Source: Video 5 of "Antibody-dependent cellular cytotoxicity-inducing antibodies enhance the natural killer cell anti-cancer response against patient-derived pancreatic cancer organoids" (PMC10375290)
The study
The authors co-culture human pancreatic tumour organoids with IL-2-activated NK cells from healthy donors, with or without antibodies whose Fc part can engage the NK-cell receptor CD16a, and follow them by live imaging.

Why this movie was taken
It is the avelumab (anti-PD-L1) condition, one of a set with NK cells alone and NK cells plus trastuzumab. Organoids (100 µm or smaller) were pre-incubated with antibody, then seeded with NK cells on a basement-membrane-extract layer. Organoids are labelled red (CellTracker Red); green is a caspase-3/7 dye reporting apoptosis, present throughout the well; both overlie brightfield. No label was described for the NK cells. Single panel, one field (1.40 x 1.15 mm), 10x; one image every 30 min for 24 h; clock and 400 µm scale bar printed. The patient line and NK dose are not stated for this movie (probably 5x10^4 NK cells per 200 organoids).

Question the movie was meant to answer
What happens to antibody-treated organoids and their caspase-3/7 signal during 24 h with NK cells?

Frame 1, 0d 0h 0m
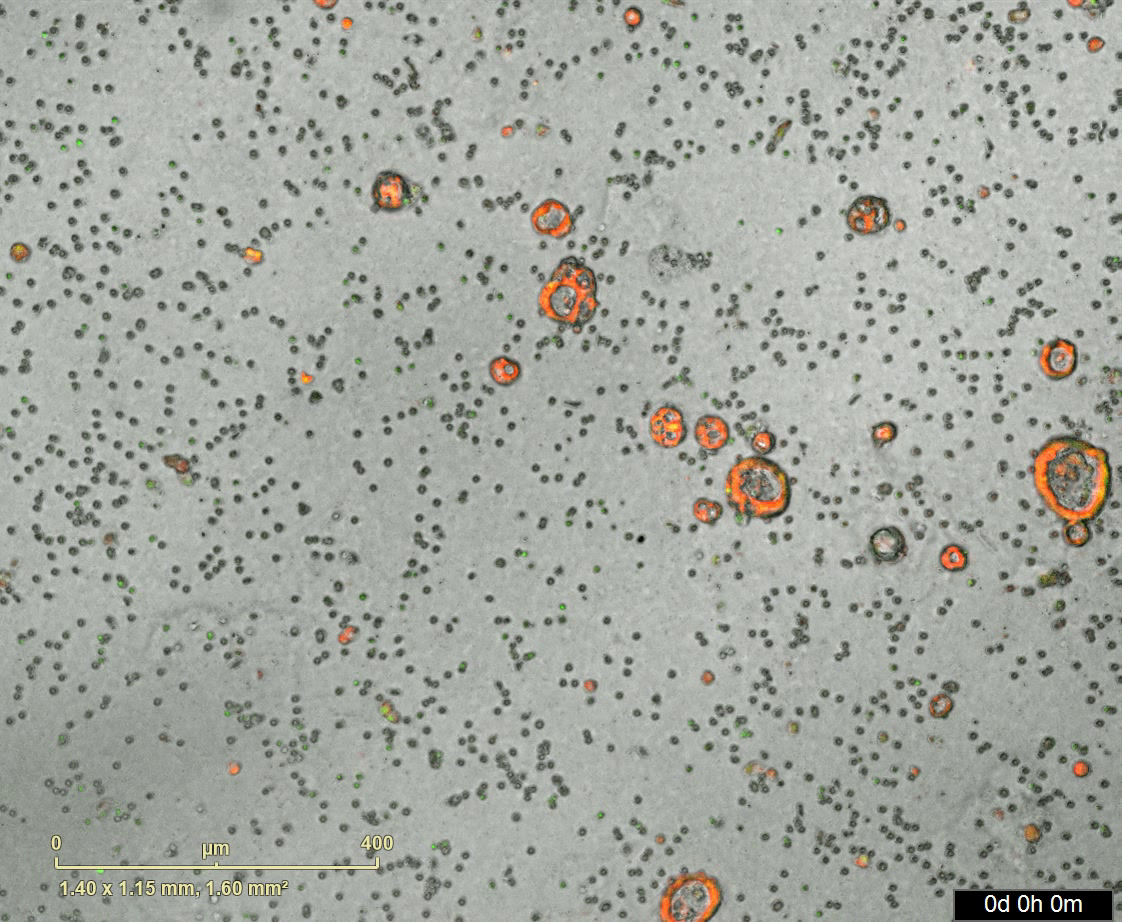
Pancreatic tumour epithelium here faces dispersed NK cells, before any widespread attack is evident. The tumour cells form hollow organoids: CellTracker marks continuous walls around lumens, some holding dark material that is probably shed cells and debris. The largest is about 100 µm across, while others are small, multi-lumened or nearly solid, and one rounded structure carries little tracker. The many unlabelled round cells, roughly 10 µm wide, are presumably the NK cells. Most lie singly or in small groups on the matrix, with only a few touching organoids.

NK cells normally crawl, test targets by contact and weigh activating against inhibitory signals. When activation wins, they release perforin and granzymes into the target, and granzyme B can switch on caspase-3. Avelumab should bind PD-L1 on the tumour cells and offer its Fc to CD16a, adding antibody-dependent killing to natural cytotoxicity; it also blocks PD-L1 from binding PD-1. This movie alone cannot separate these routes.

Caspase-3/7 signal is sparse, confined mainly to scattered single cells, debris and small spots at organoid edges. Some cells were therefore probably already dying from handling, but most organoid walls are intact and largely caspase-negative, giving a baseline for what contact with NK cells does next.

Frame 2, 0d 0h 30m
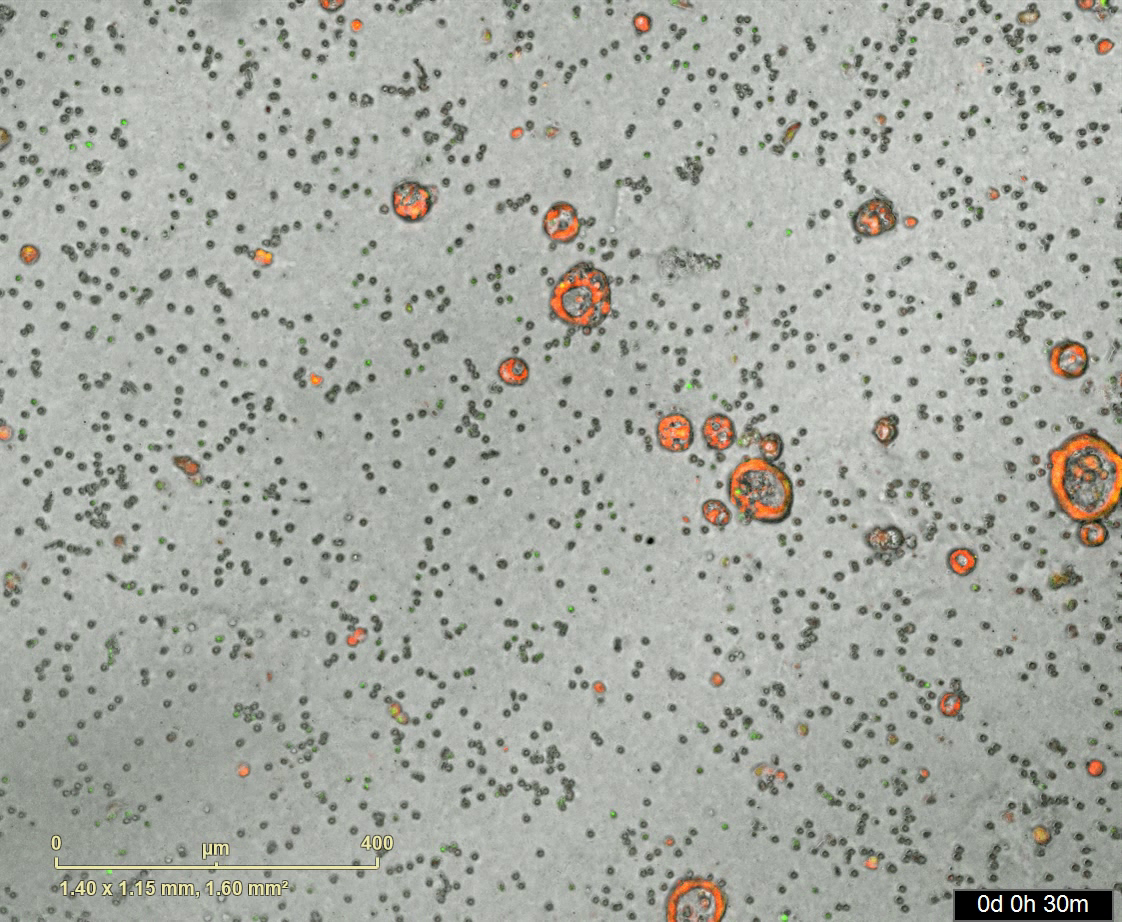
NK cells have mostly settled rather than begun to hunt, and the few contacts present have not yet produced a clear apoptotic response. About two-thirds of the small round cells stay within roughly 4 µm of their starting place over this half hour, so most contacts probably come from cells that landed beside an organoid. The rounded, tracker-poor organoid has changed most: its smooth outline has become smaller and irregular, with several probable NK cells clustered at its edge. A small organoid nearby has also gained an attached cell and shows weaker tracker. Early NK attack could cause this through loss of membrane integrity or wall tension, but lumen collapse, rotation or a focus change could look the same.

The larger organoids keep continuous walls and open lumens, and caspase-3/7 signal remains confined to scattered cells and small spots at organoid edges. NK cells must meet a target, form a synapse and deliver granules before caspase activity builds up, so little apoptosis is expected this early. The contacts alone cannot show whether avelumab is engaging CD16a.

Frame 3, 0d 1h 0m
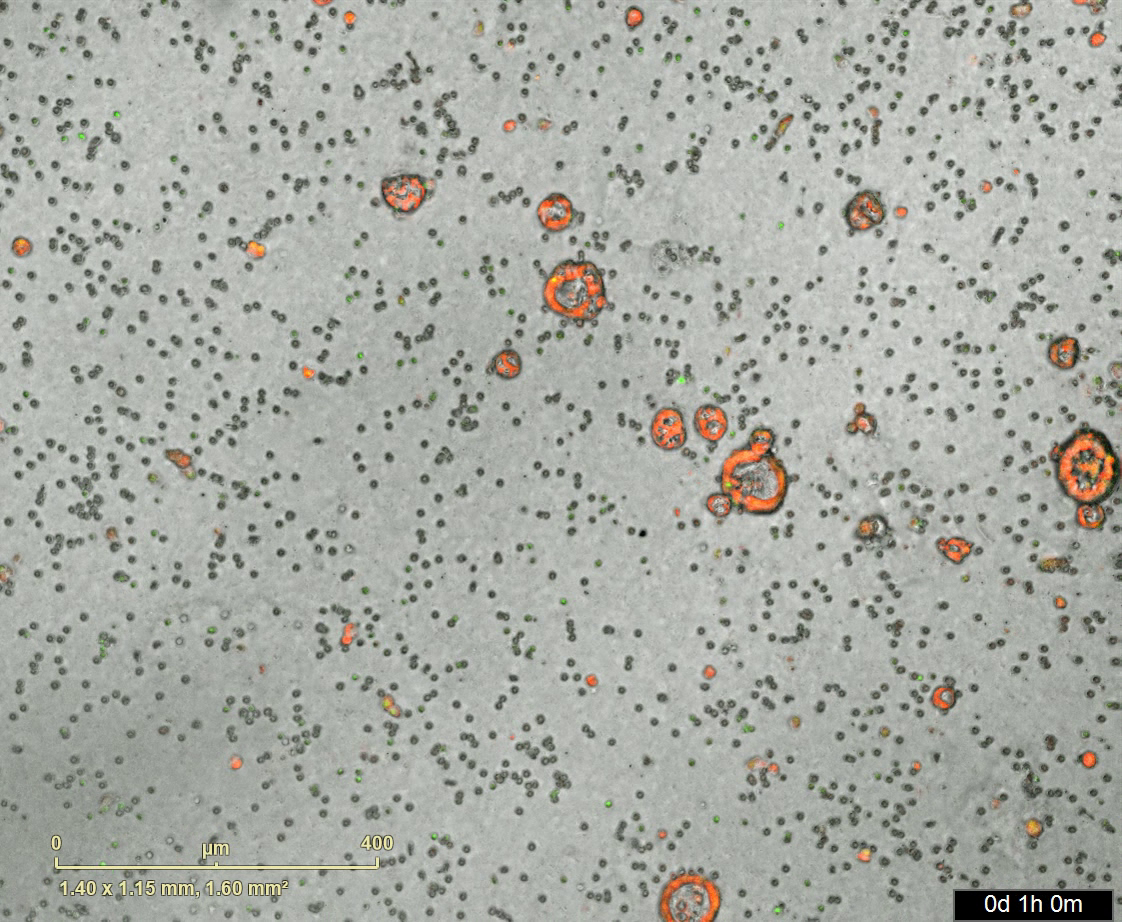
Some tumour organoids lose lumen volume and wall tension while another inflates, all before any broad caspase-3/7 response. The large hollow organoid at the field edge has shrunk from roughly 110 to 90 µm in height; its wall looks thicker and its lumen is crowded with dark cells or debris. A small ring-shaped organoid has folded into an angular, nearly closed body, and another has become compact and uneven. The largest central organoid instead widens, and two small organoids have come up against its wall, probably carried together on the matrix.

The shrinking organoid has probably lost lumen fluid through a leak and recoiled. This need not be NK damage: in the study's organoid-only movie a hollow organoid shrinks from about 106 to 87 µm in its first 30 minutes, and pancreas-derived organoids elsewhere inflate and suddenly collapse on their own (PMC7903752). The folding of the small ring could be early attack or handling damage. A tiny cluster now carries two tracker-positive round bodies, probably blebs or extruded cells.

Most NK cells remain dispersed and caspase-3/7 signal stays spotty, so shape change precedes detectable apoptosis here.

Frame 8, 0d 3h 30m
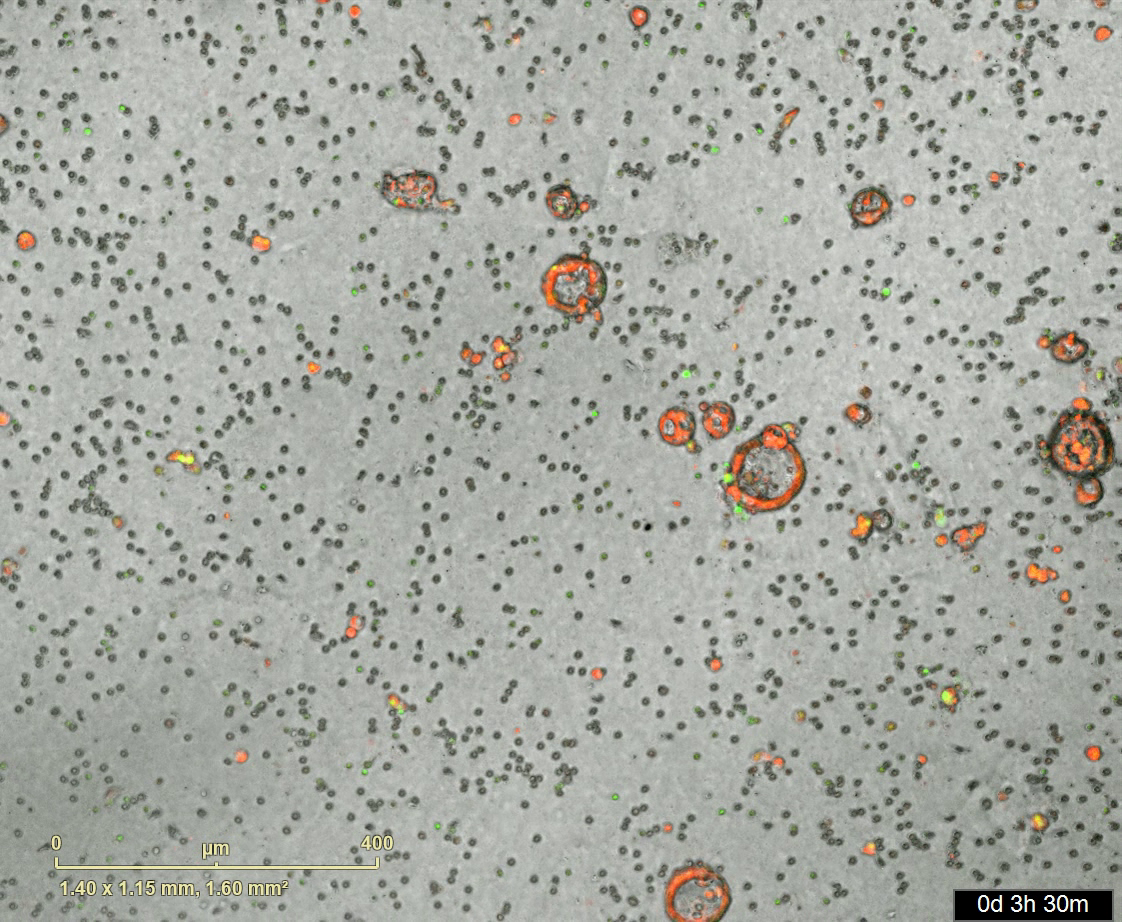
Small tumour organoids are now coming apart while some larger ones still hold a sealed epithelium. One compact organoid loosened within 30 minutes after 1h and by 3h 30m is a scatter of round, tracker-positive cells or blebs, with a little caspase-3/7 signal on the way. The small folded ring has likewise separated into tracker-positive pieces, and another small body became caspase-positive from 1h 30m. The tracker-poor organoid has sorted into a smooth, sealed-looking vesicle and a tracker-positive lobe, probably cells it has expelled.

The organoid toward the upper left behaves differently: it widens from about 45 to 70 µm until 3h as its tracker thins, then turns ragged and trails material. It may be flattening onto the matrix, since a small organoid also spreads and frays in the organoid-only movie.

NK killing would fit the scattered clusters, since a few lethal hits can dismantle a cluster of few cells. Many fragments remain caspase-negative, so detachment or perforin lysis may precede or bypass caspase activation; spontaneous death after handling is also possible.

The largest central organoid has widened from roughly 75 to 95 µm since the start as its wall thinned, probably by secreting fluid into a closed lumen. Strong caspase-3/7 spots appear at its flank, where a small attached organoid has lost its outline, so apoptosis is local.

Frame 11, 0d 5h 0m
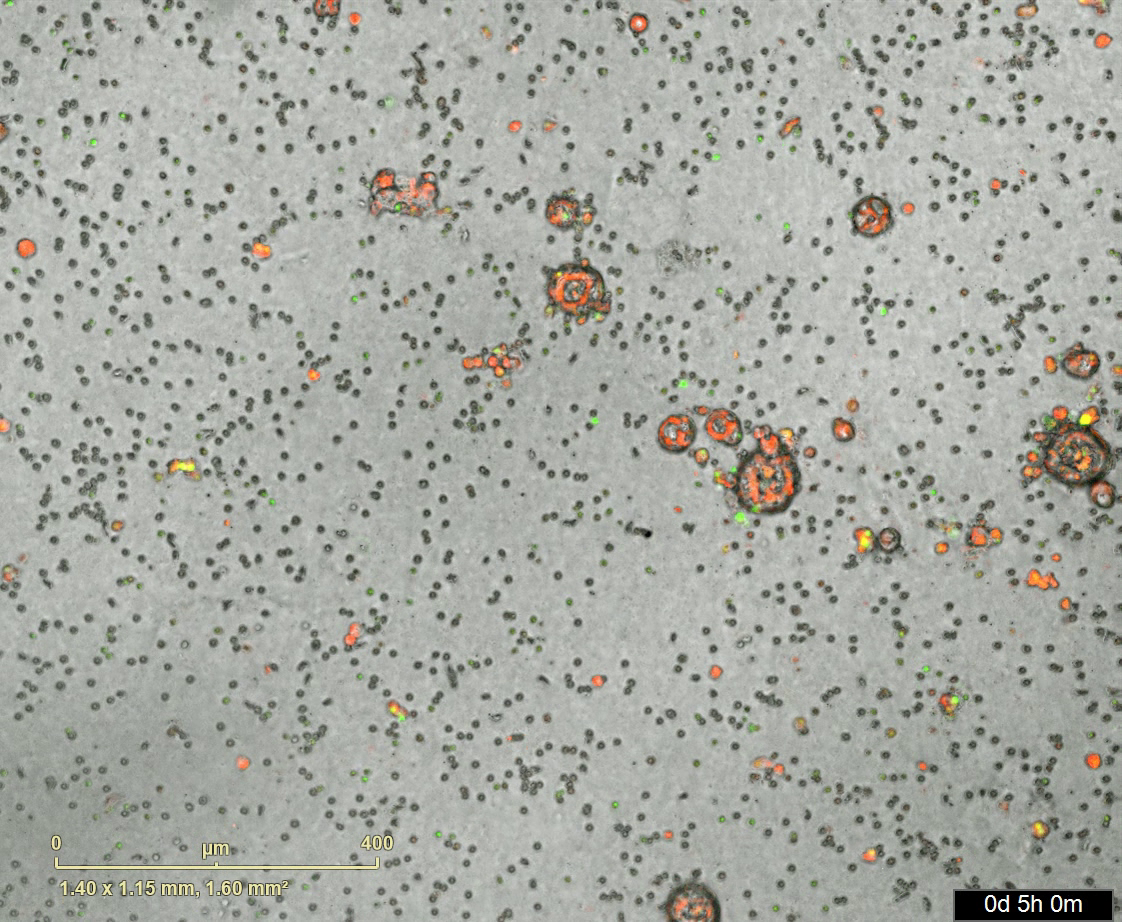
The large hollow organoids are now losing their seal, and each deflates abruptly. The upper central organoid and the one at the lower field edge collapse between 4h and 4h 30m. The largest central organoid keeps its open lumen until 4h 30m, then shrinks from about 95 to 75 µm by 5h, with its wall thickened and folded inward. Such staggered collapse argues against a shared focus change. Lumen fluid probably escapes through a breach and the stretched epithelium recoils. NK damage could open that breach, and round cells and caspase-positive spots do sit at some flanks. Rising lumen pressure alone is enough elsewhere, however: pancreas-derived organoids inflate, rupture and deflate without immune cells (PMC7903752), so collapse is not by itself a sign of attack.

The collapsed walls remain mostly caspase-negative, so deflation is not yet death. The right-edge organoid instead gains tracker-positive round bodies around its rim, some turning caspase-positive, probably extruded dying cells or blebs. The spread organoid toward the upper left opens into separate tracker-positive masses joined by a thin, faint middle, consistent with structural breakup.

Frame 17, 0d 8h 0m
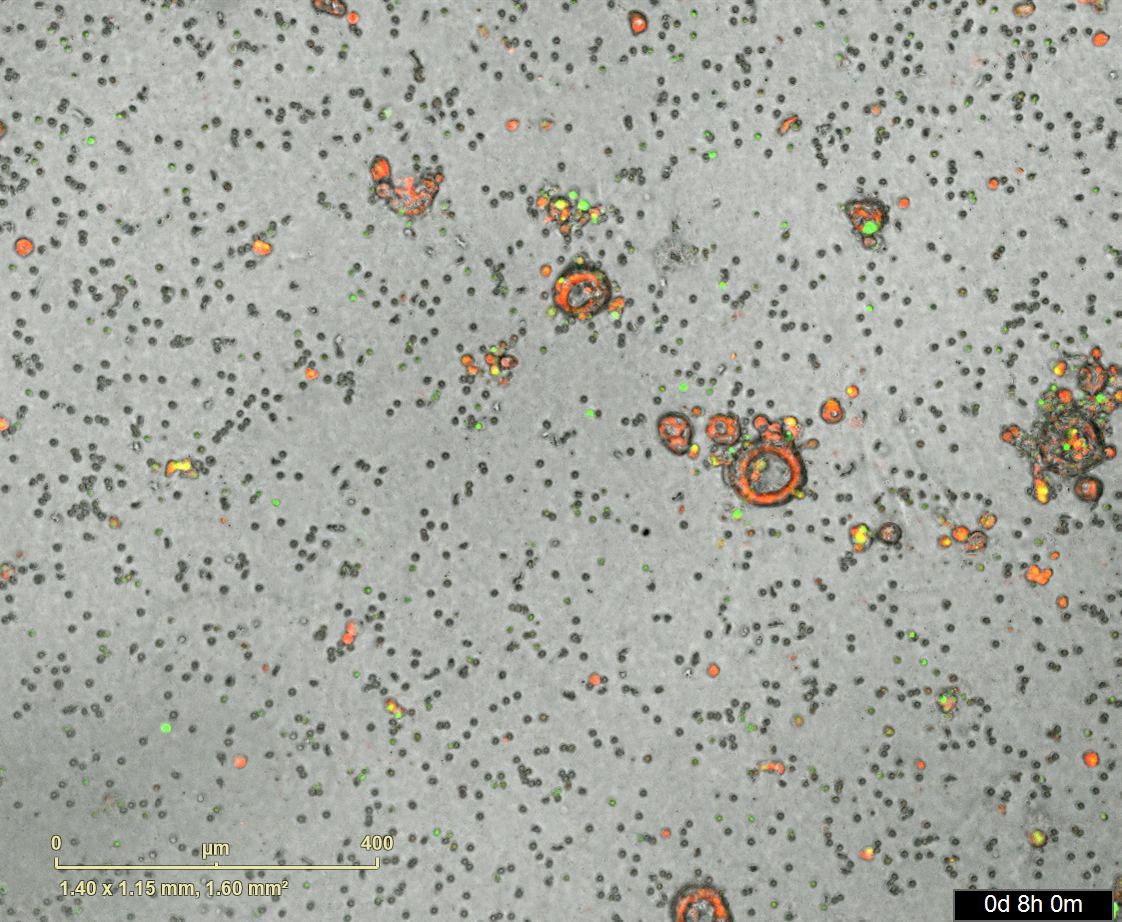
The tumour organoids are splitting into two fates: some reseal and refill, others break down with rising caspase-3/7 signal. The largest central organoid regains an open lumen from about 6h and reaches roughly 85 µm by 8h, with a smooth, continuous wall. The upper central and lower-edge organoids also reopen. Their earlier loss of seal was therefore reversible: surviving cells probably closed the breach and resumed ion-driven fluid secretion, which requires working junctions. The organoid-only movie shows the same cycle, with a collapsed cyst regrowing from about 83 µm at 3h to 97 µm by 8h, so refilling is ordinary organoid physiology that continues here beside NK cells.

The small organoid above the upper central one instead falls apart between 5h 30m and 6h 30m into caspase-positive and tracker-positive pieces. The round organoid farther right stays intact until 7h 30m, then contracts within 30 minutes around a bright caspase-positive spot. The right-edge organoid becomes ragged, crowded with small round cells and caspase-positive bodies, consistent with concentrated NK attack. Some of those bodies lack tracker, so they could be dying NK cells as well as tumour cells that leaked dye.

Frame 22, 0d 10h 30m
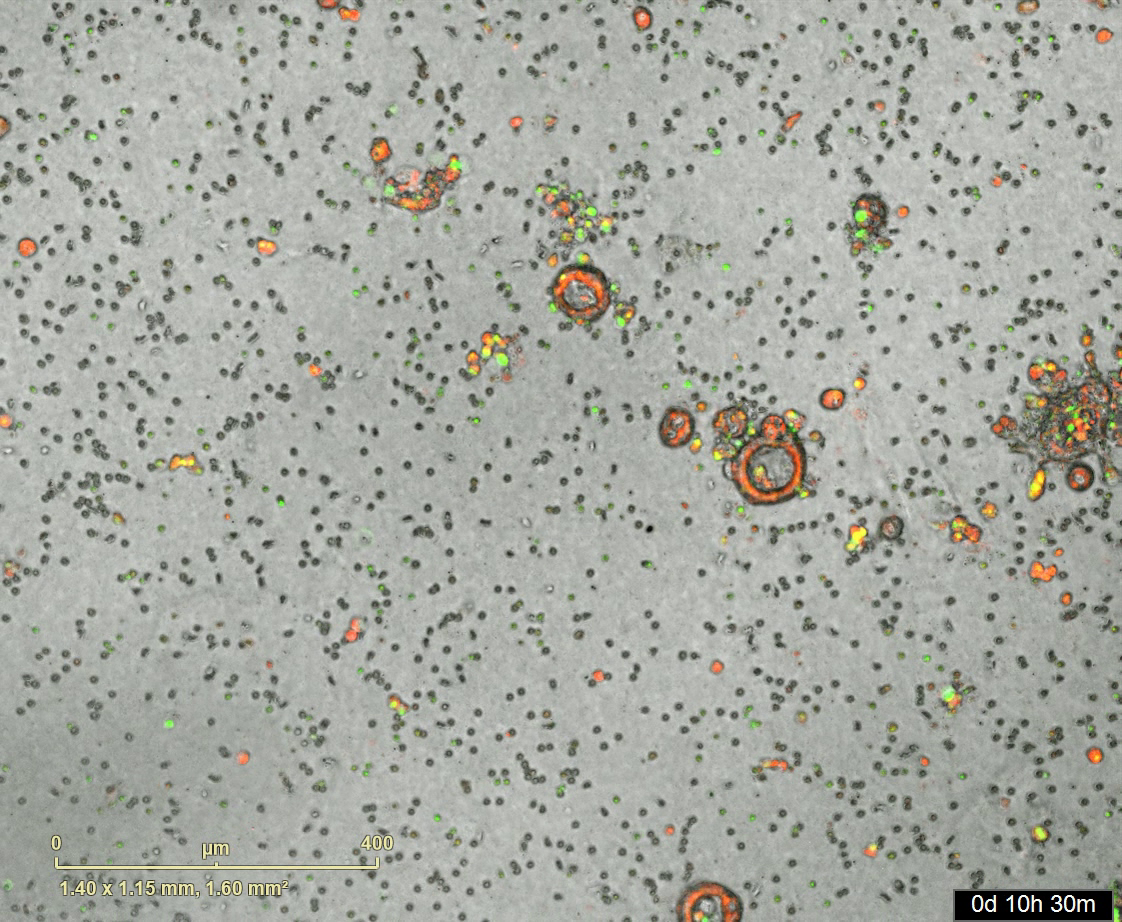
NK-cell attack now appears concentrated on a few organoids, while their sealed neighbours survive. The right-edge organoid loses its rounded outline from 8h 30m and spreads into a loose mass of tracker-positive pieces, caspase-positive bodies and small unlabelled cells with a spiky fringe. A small ring organoid just above it loses its wall by about 9h 30m and is drawn into the same mass. Accumulating NK cells may be prying the epithelium apart as they kill it, though tumour-cell protrusions could form some of the fringe.

Apoptosis also spreads cell by cell. The contracted organoid farther up and to the left goes from one large caspase-positive spot to two by 9h 30m and sheds debris, while the upper-left remnant and the small cluster below-left of the upper central organoid gain caspase signal from about 8h 30m. One small ring beside the largest central organoid becomes ragged with caspase-positive specks.

The largest central and upper central organoids keep continuous walls and open lumens, so their resealing has held. Intact junctions, fewer productive NK contacts or weaker activating signals could protect them; PD-L1 level is not visible here.

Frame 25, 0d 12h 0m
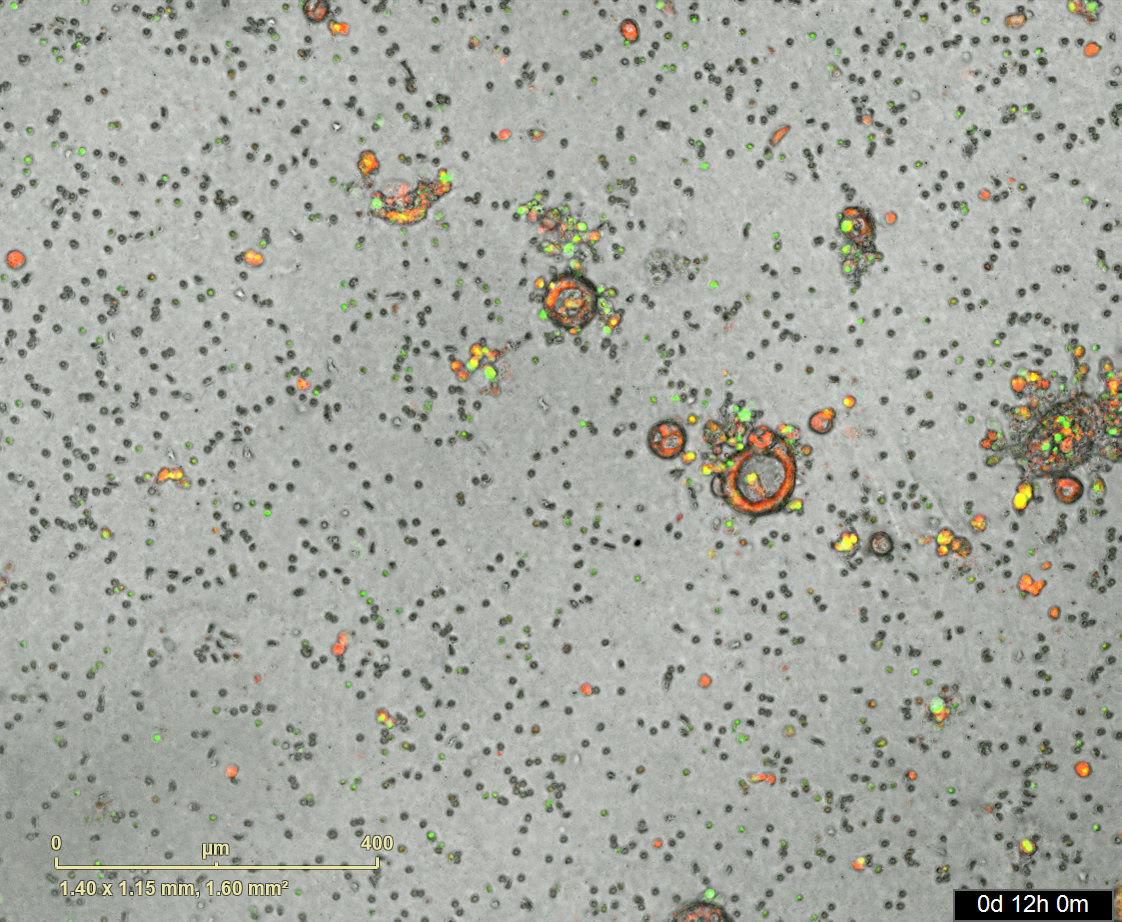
Killing is spreading through the smaller bodies around a surviving cyst, and a resealed organoid collapses again. The lower-edge organoid keeps a clear wall and lumen until 11h, then by 11h 30m its wall thickens over a closed lumen, and a caspase-positive body sits on its outer surface by 12h. Its seal therefore failed a second time, now with a dying cell at the wall.

The small ring organoid beside the largest central organoid loses its lumen and outline by 12h and becomes a patch of tracker-positive and caspase-positive pieces. The largest organoid itself keeps a smooth wall and open lumen, although a caspase-positive body sits inside, probably a dying cell shed from the wall. Shedding single dying cells can let an epithelium stay sealed. Since attackers and targets mingle nearby, distance from NK cells alone does not explain this survival.

The upper central organoid is now less secure: between 11h and 11h 30m its lumen narrows and fills with tracker-positive material, its wall looks thicker, and caspase-positive bodies gather at its flanks. It is probably leaking again. The right-edge mass gains caspase-positive spots, and the contracted organoid trails more apoptotic bodies, consistent with continuing dismantling. Some of these spots could be dying NK cells.

